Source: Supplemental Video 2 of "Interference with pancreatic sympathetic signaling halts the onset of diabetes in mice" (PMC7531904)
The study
The authors ask whether sympathetic nerve signalling in the pancreas influences the immune attack on insulin-producing β cells. They use RIP-LCMV-GP mice, whose β cells carry a viral antigen; infection with LCMV virus induces CD8+ T cells against that antigen. Some mice are treated to remove sympathetic nerves or block adrenoceptors.

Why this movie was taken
It shows a living, anaesthetised mouse given 6-OHDA, a toxin that depletes peripheral sympathetic neurons; companion movies show vehicle and prazosin treatment. Imaging was done 10 to 12 days after infection. Confocal z-projection: blue, laser reflection, used to show islets (the legend says two); green, CX3CR1-GFP, macrophages (also dendritic cells, per the text); red, DsRed, transferred P14 CD8+ T cells specific for the antigen. Left panel, merge; right panel, apparently red alone. The printed clock runs from 0 to 18 min; the legend states a z-stack every 20 s, which does not fit 93 frames exactly. No scale bar.

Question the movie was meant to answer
Where are the T cells and macrophages relative to the islets in a 6-OHDA-treated mouse, and how, if at all, do they move?

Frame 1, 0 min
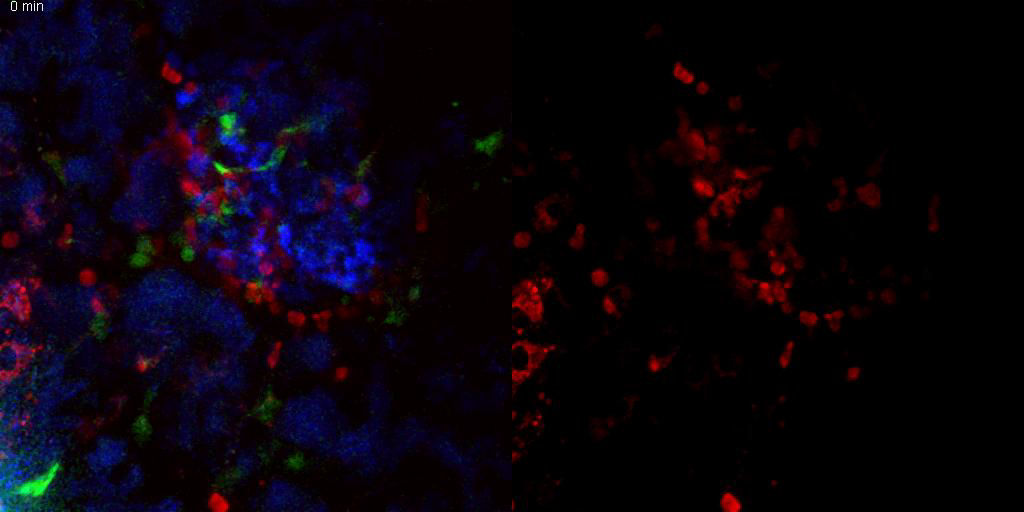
Transferred P14 CD8+ T cells have already reached the pancreas and gathered at an islet. The islet is the strongly reflective, lobed cell cluster. Its β cells carry the LCMV glycoprotein, so P14 receptors can recognise its peptide on MHC class I; recognition can stop a migrating T cell and trigger killing. DsRed-labelled cells crowd one flank and the lower margin and overlap the islet interior, while others lie scattered in the surrounding, probably exocrine, tissue. Because this is a projection, overlap does not prove entry or contact.

CX3CR1-GFP macrophages or dendritic cells, which can present antigen and guide T cells, lie in both compartments. Some within the islet outline are stretched into long processes; several outside look rounder. Granular, ring-like DsRed-channel structures at the tissue edge farthest from the islet do not resemble single lymphocytes and may be debris-laden cells or autofluorescence.

Sympathetic terminals normally release noradrenaline, which acts on adrenoceptors on vessels, islet cells and leukocytes. 6-OHDA should have depleted these terminals, but no nerve marker shows it here. The scene fits established infiltration at days 10 to 12. Round and elongated T cells coexist, but only later frames can show whether they crawl, pause or stay put.

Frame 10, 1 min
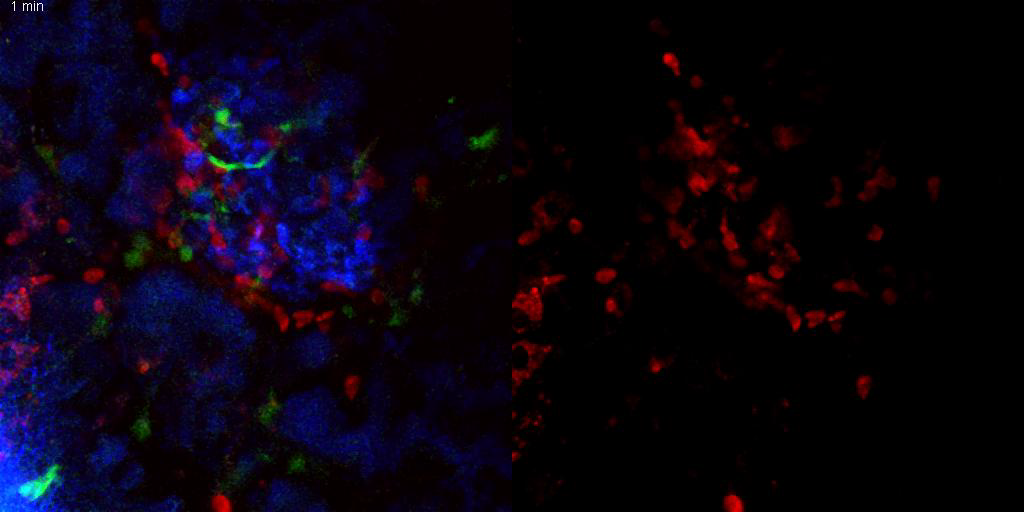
The P14 T cells are actively crawling, which answers the question left at the start, though not all of them travel. At the islet's upper tip, DsRed signal stretches and shifts outward along its border. Beyond the lower margin a T cell moves farther from the islet, while a nearby elongated one in the gap between two exocrine lobules crawls the opposite way, dims for a moment and probably joins the marginal row about two cell diameters away. Out in the exocrine tissue a round T cell lengthens with little displacement. These shifts exceed the slight common drift of the tissue, and their differing directions suggest local searching rather than one shared pull. Underneath, actin-driven protrusion and myosin contraction probably power the shape changes.

In the same gap, one compact CX3CR1-GFP cell, brighter than most resident ones, appears in a single time point and is gone 12 s later. Non-classical blood monocytes carry high GFP in these mice (PMC5742122), so this is probably a monocyte passing through a vessel there, although no vessel is labelled.

T cells at the islet flank rearrange too, but crowding prevents secure tracking, so arrest on β cells remains unproven.

Other CX3CR1-GFP cells hold position; the one inside the islet reshapes its long process, probably sampling its surroundings. The granular DsRed-channel structures stay put, supporting the view that they are not migrating lymphocytes.

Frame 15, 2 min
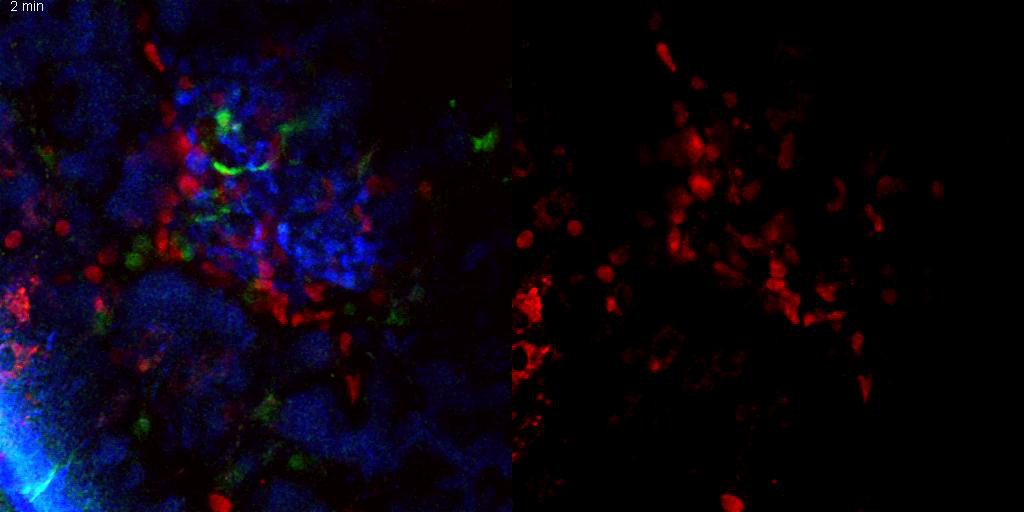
P14 T cells keep patrolling the islet border, alternating between stretched and compact shapes as amoeboid crawling would require. The cell at the upper tip draws out from a compact body into a rod along the border. Below the lower margin, the outlying T cell briefly forks, then tapers away from the islet with little net travel, probably extending competing protrusions before one wins. Between it and the marginal chain another T cell appears as a small spot and enlarges, probably rising from a different depth.

At the islet's lower corner, DsRed-labelled cells extend down the flank and come to lie beside rounded CX3CR1-GFP cells. Brief antigen-sampling contact is possible, but the projection cannot confirm touch. In nearby exocrine tissue, one elongated T cell fades from view, an oval one rounds up, and a new one emerges beside it.

CX3CR1-GFP cells largely stay anchored. Spreading reflection and faint tissue outlines suggest a small focal shift, so some T-cell appearances may not be migration.

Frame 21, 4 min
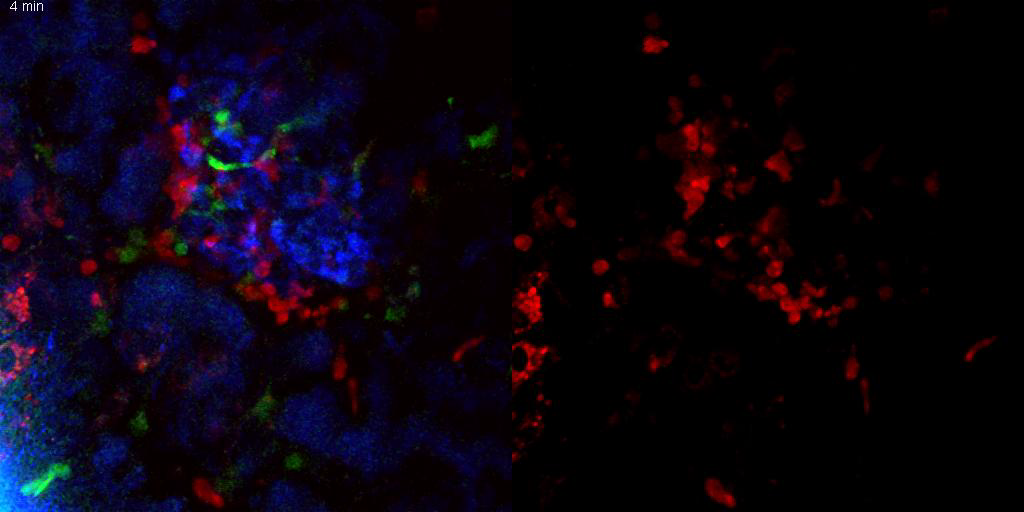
P14 T cells keep switching between crawling and compact postures, and they do so independently of one another. The rod-shaped cell at the islet's upper tip shortens into a lobed body while edging outward, as if its rear had contracted and new protrusions were testing a direction. Below the islet, the nearer outlying T cell elongates and closes on the farther one, which thins but barely advances. They may share a path through the stroma, though nothing here labels matrix or vessels.

Along the lower margin, stretched T cells become a tighter row of rounded ones, and a compact T cell brightens within the islet outline. Antigen recognition could cause such rounding, but so could crowding. A curved T cell appears abruptly in distant exocrine tissue, then straightens in place, so it probably came from another depth.

CX3CR1-GFP cells stay anchored beside this traffic. The GFP flare at the reflective tissue edge comes and goes, so it is probably focal shift rather than a cell arriving.

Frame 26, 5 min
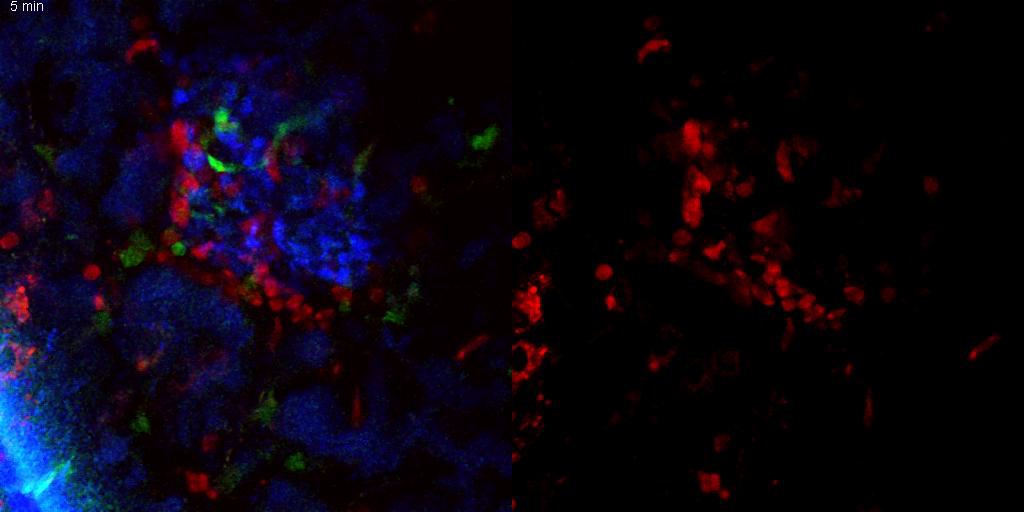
P14 T cells keep reshaping around the islet, and the marginal group loosens again, so the rounding seen at 4 min was not a lasting arrest of the whole row. A T cell stretches out below the row into the exocrine side, and a faint DsRed band develops in the gap between islet and neighbouring lobule, probably T cells slightly out of focus along this septum. The upper-tip cell turns its lobed body into a curved rod along the border, completing another contract-and-extend cycle.

Inside the islet outline, one T cell lengthens with little travel, while others along the flank form a tighter column. The nearer outlying cell shrinks to a spot as the thin one stays extended, which weakens my shared-path idea. In the exocrine tissue a stretched T cell becomes knobbly, and a dim one brightens in place nearby, probably from another depth.

CX3CR1-GFP cells stay anchored. At the lower corner, a round one keeps a T cell beside it throughout, compatible with prolonged contact.

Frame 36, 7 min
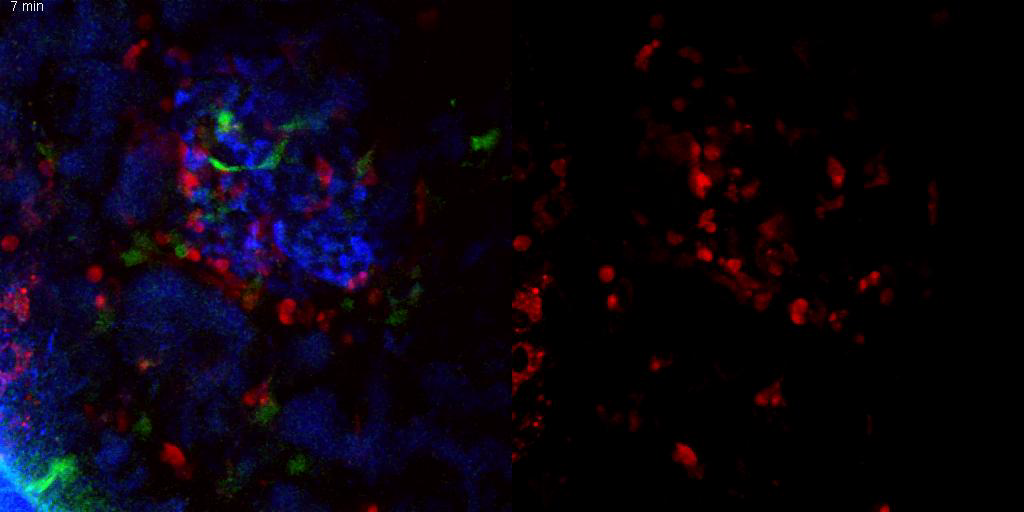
P14 T cells now show directed crawling as well as reshaping. The T cell that had stretched out below the marginal row travels through the exocrine tissue as a rod, then slows and broadens beside a stationary CX3CR1-GFP cell. That sequence fits an encounter with a possible antigen-presenting cell, although a tissue obstacle could also slow it and the projection cannot prove contact. The knobbly T cell deeper in the exocrine tissue also travels, advancing nearly three cell diameters with a thin tail behind it, probably a uropod, while a dimmer T cell slides in behind it. Farther out, an elongated T cell glides out of the field, so leaving the islet's vicinity need not mean changing depth.

At the islet's lower corner, T cells from the flank column overlap the brighter round CX3CR1-GFP cell for more than a minute and then begin to separate, while DsRed signal clears from the dimmer GFP cell next to it, which it had covered for nearly four minutes. Contact, if real, therefore lasts minutes there and may involve different T cells. T cells along the septum stretch parallel to it, probably guided by its stroma, while the flank and marginal groups thin out.

CX3CR1-GFP cell bodies stay anchored, but the one inside the islet lengthens its curved process early and keeps it extended, probably to survey neighbouring cells.

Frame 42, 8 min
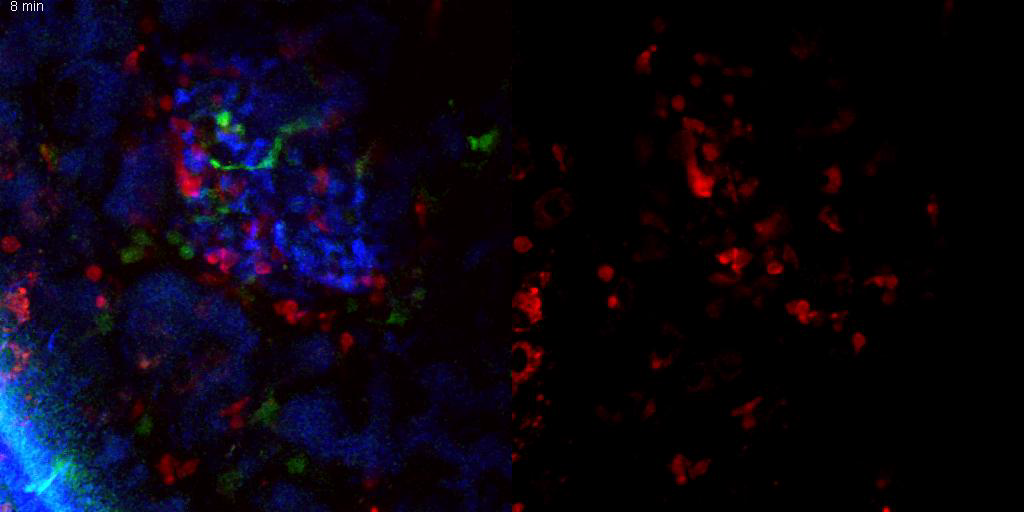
P14 T cells combine short visits to CX3CR1-GFP cells with continued probing of the islet edge. In the exocrine tissue, the T cell that had slowed beside a GFP cell stretches into a rod within the first frames, then contracts, thins and edges away, leaving the GFP cell in place. That departure argues against a stable antigen-dependent arrest there. Deeper in that tissue, the T cell that had been advancing stops, lobes and turns back to lie against the dimmer T cell that followed it. Together they look like one forked cell, but their unequal DsRed brightness and changing gap favour two cells overlapping.

At the islet's lower corner, T cells draw away from the round GFP cell along the margin, fuse in projection into a wedge, then resolve as a cluster overlapping the islet edge, compatible with entry but not proof of it. The septal band fades as they gather, although focus also shifts. Flank T cells merge into one long streak.

By contrast, two round T cells beyond the corner hold still, one beside a GFP cell: perhaps arrested, perhaps simply non-motile.

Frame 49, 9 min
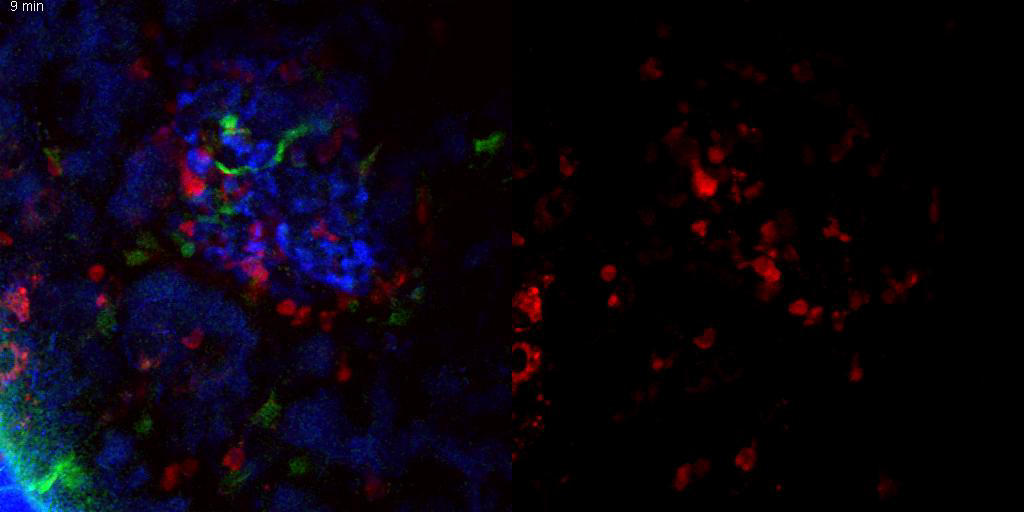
P14 T cells keep alternating between travel and close-range probing, and some crawl away from the islet as persistently as others press on its edge. In the exocrine tissue, a branched T cell beside a GFP cell resolves into one elongated body, crawls off and rounds up, as if one protrusion had won and pulled it free. Below the margin, another stretches and moves farther from the islet with a narrow trailing end, probably a uropod.

At the islet's lower corner, one T cell slides along the margin and merges in projection with its neighbour. Another appears beneath the shortening flank streak, drifts down and pauses beside the round CX3CR1-GFP cell, supporting serial visits. Inside the neighbouring exocrine lobule, a dim T cell brightens and broadens while moving roughly two cell diameters away from the islet in about a minute, so it is crawling laterally and probably also up from another depth. Within the islet outline, a T cell that had been elongated becomes compact and branched at one spot.

The two round T cells beyond the corner stay put, so their immobility now outlasts these visits. CX3CR1-GFP cell bodies remain anchored.

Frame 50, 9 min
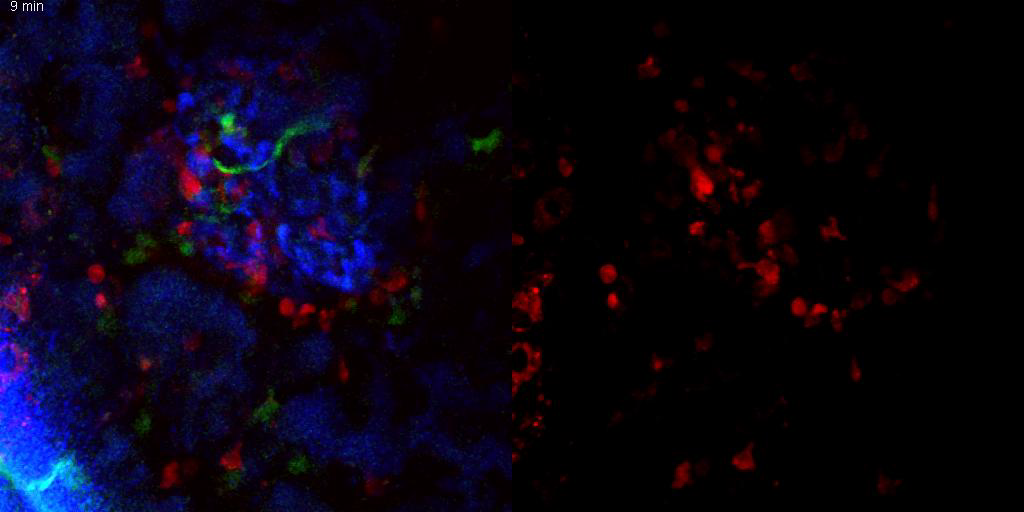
P14 T cells change shape more than position over this brief step. In the exocrine tissue, the T cell that had rounded up after leaving its GFP neighbour draws a pointed end out on the islet side, behind the direction it has been travelling, so this is more likely a trailing uropod than a new leading edge. Its body edges onto a second, dimmer CX3CR1-GFP cell, although the projection cannot show touch. The upper-tip T cell also sharpens into an angular, pronged shape. Near the outer end of the marginal row, the oblique DsRed streak beside CX3CR1-GFP cells thickens, from one contracting cell or two overlapping ones.

The T cell inside the neighbouring lobule dims almost in place as reflection surges at the tissue edge. A focal shift could explain both, so the dimming alone does not show that the cell has changed depth.

The two round T cells beyond the corner remain still, and the long CX3CR1-GFP process inside the islet keeps its curve, so neither responds visibly to the nearby traffic.

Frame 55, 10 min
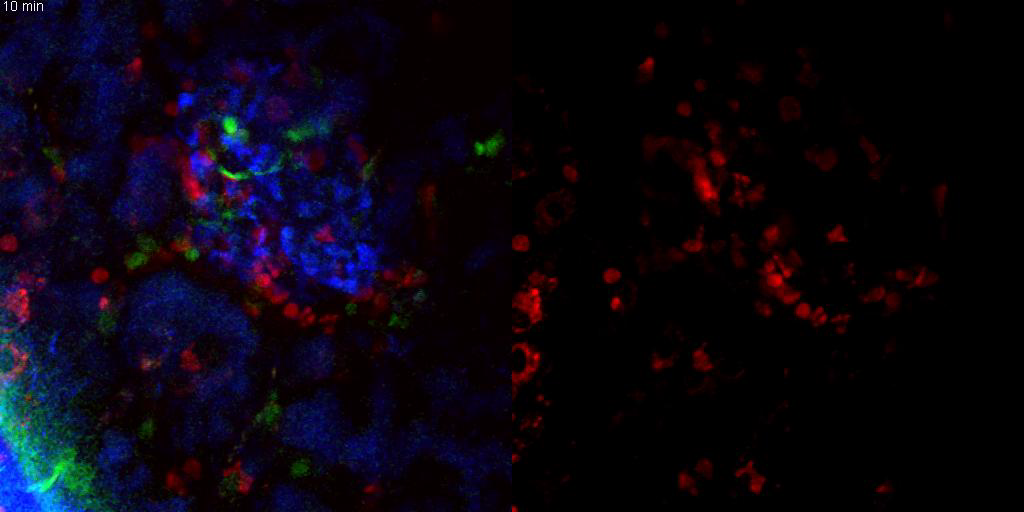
P14 T cells rearrange at the islet edge and keep visiting CX3CR1-GFP cells outside it. The exocrine T cell with the pointed rear slides fully onto the dimmer GFP cell beyond its first neighbour, then splits its shape into a fork that spans the GFP cell body. This is the second CX3CR1-GFP cell that the same T cell overlaps on its way out from the margin, which fits serial sampling, though both cells may simply lie along one stromal route. Inside the neighbouring exocrine lobule, the dim T cell elongates, then contracts into an angular body with a pointed extension, moving about one cell diameter farther from the islet.

Along the margin, T cells spread from the lower-corner cluster toward the row and form a nearly continuous chain. The oblique streak at its outer end separates into rounded cells, favouring overlap over one stretched cell. The narrow T cell farther out fades from view, probably into another depth.

A small T cell at the corner shifts into overlap with CX3CR1-GFP cells, another possible visit. The long GFP process inside the islet loses its middle segment; it may be retracting or bending out of focus. The two round T cells stay put.

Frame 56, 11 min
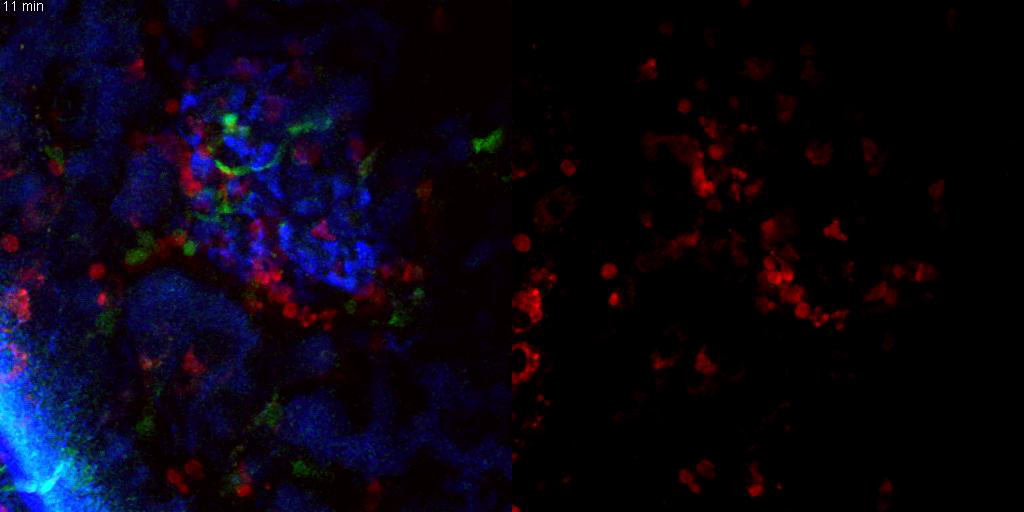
P14 T cells keep reshaping at the islet edge, and the septum between islet and neighbouring lobule again carries more of them. At the lower corner, DsRed signal that had been a compact spot stretches along the septum between the rounded CX3CR1-GFP cells, probably one or more T cells elongating along stroma beside possible antigen-presenting cells. The flank streak breaks up into separate bodies, so it was at least partly several overlapping cells. The marginal chain persists, while a T cell within the islet outline grows more branched without travelling, consistent with local probing.

In the exocrine tissue, the forked T cell gathers into a more compact body on the far side of its second GFP neighbour, as if one arm had won and it were moving past.

The long CX3CR1-GFP process in the islet is continuous again, so its missing segment was probably out of focus rather than retracted. A second GFP process beside it sharpens too; the surging reflection at the tissue edge also suggests a focal shift. The two round T cells remain still.

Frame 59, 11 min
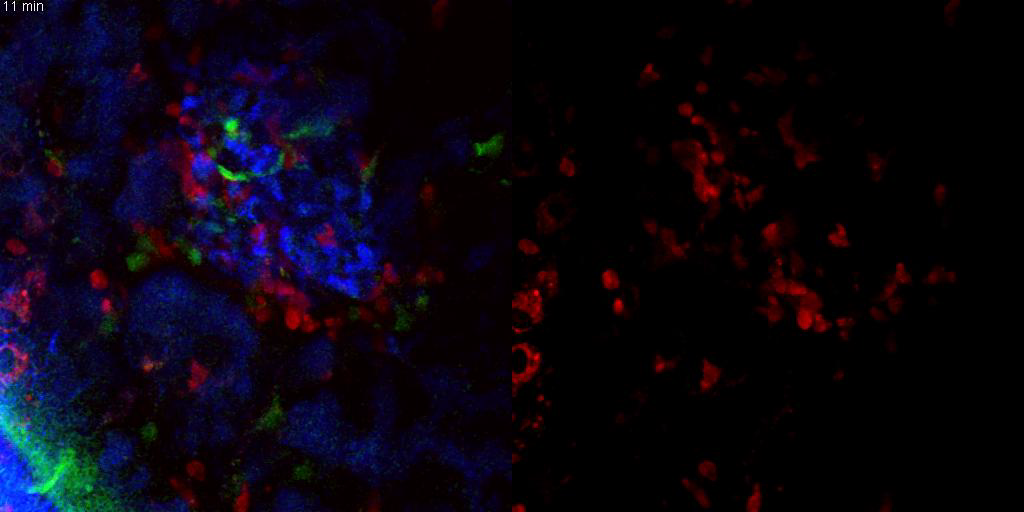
P14 T cells reach the long CX3CR1-GFP process inside the islet while others keep crawling along its border. DsRed signal near the free end of that process, which had been two dim rounded cells, stretches and comes to overlap it, so T cells are probably approaching this macrophage or dendritic cell within the islet, although a projection cannot prove contact. In the septum, DsRed signal contracts between the GFP cells, then pushes out several blunt corners. This fits a T cell that has paused and is testing directions, although a second overlapping cell could contribute.

At the lower margin, rounded T cells merge in projection into streaks. Higher on the flank, small DsRed bodies line up along the islet edge, probably T cells following one another or rising into view. The branched T cell within the islet outline becomes more compact without travelling. In the exocrine tissue, the T cell that had passed its second GFP neighbour moves on toward the edge of the field.

The lobule's angular T cell briefly lengthens and then re-forms its point, moving about half a cell diameter. The two round T cells only drift with their surroundings, one still beside its GFP neighbour.

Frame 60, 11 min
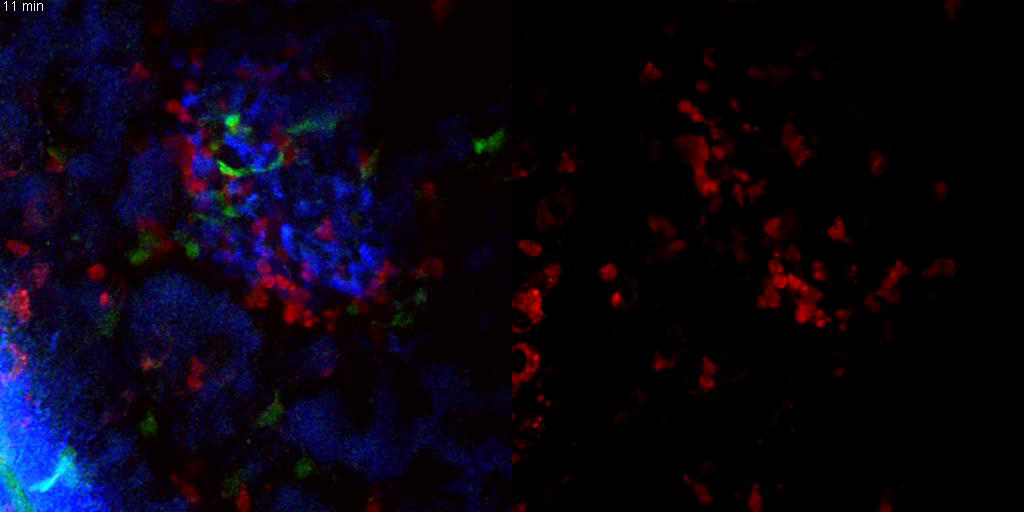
P14 T cells again change shape more than position. Inside the neighbouring exocrine lobule, the angular T cell narrows at its middle into two lobes joined by a waist. A crawling T cell can take this form as its nucleus squeezes through a tight gap between acini. Two overlapping cells, or less likely a dividing one, would look similar, so the next frames must show whether the lobes rejoin or part. Within the islet, DsRed signal still overlaps the end of the long CX3CR1-GFP process, so that possible visit continues.

Along the islet's lower margin, the streaks resolve into closely packed rounded bodies, so overlap or blur probably contributed to them more than stretching did. In the septum, blunt DsRed signal spreads obliquely across the rounded CX3CR1-GFP cells, suggesting renewed elongation beside them, though contact remains unproven.

GFP signal brightens at the islet's near edge while one distant round T cell fades and its elongated neighbour sharpens. With reflection surging at the tissue edge, this is probably a depth shift rather than recruitment. The two round T cells beyond the corner only share the tissue drift.

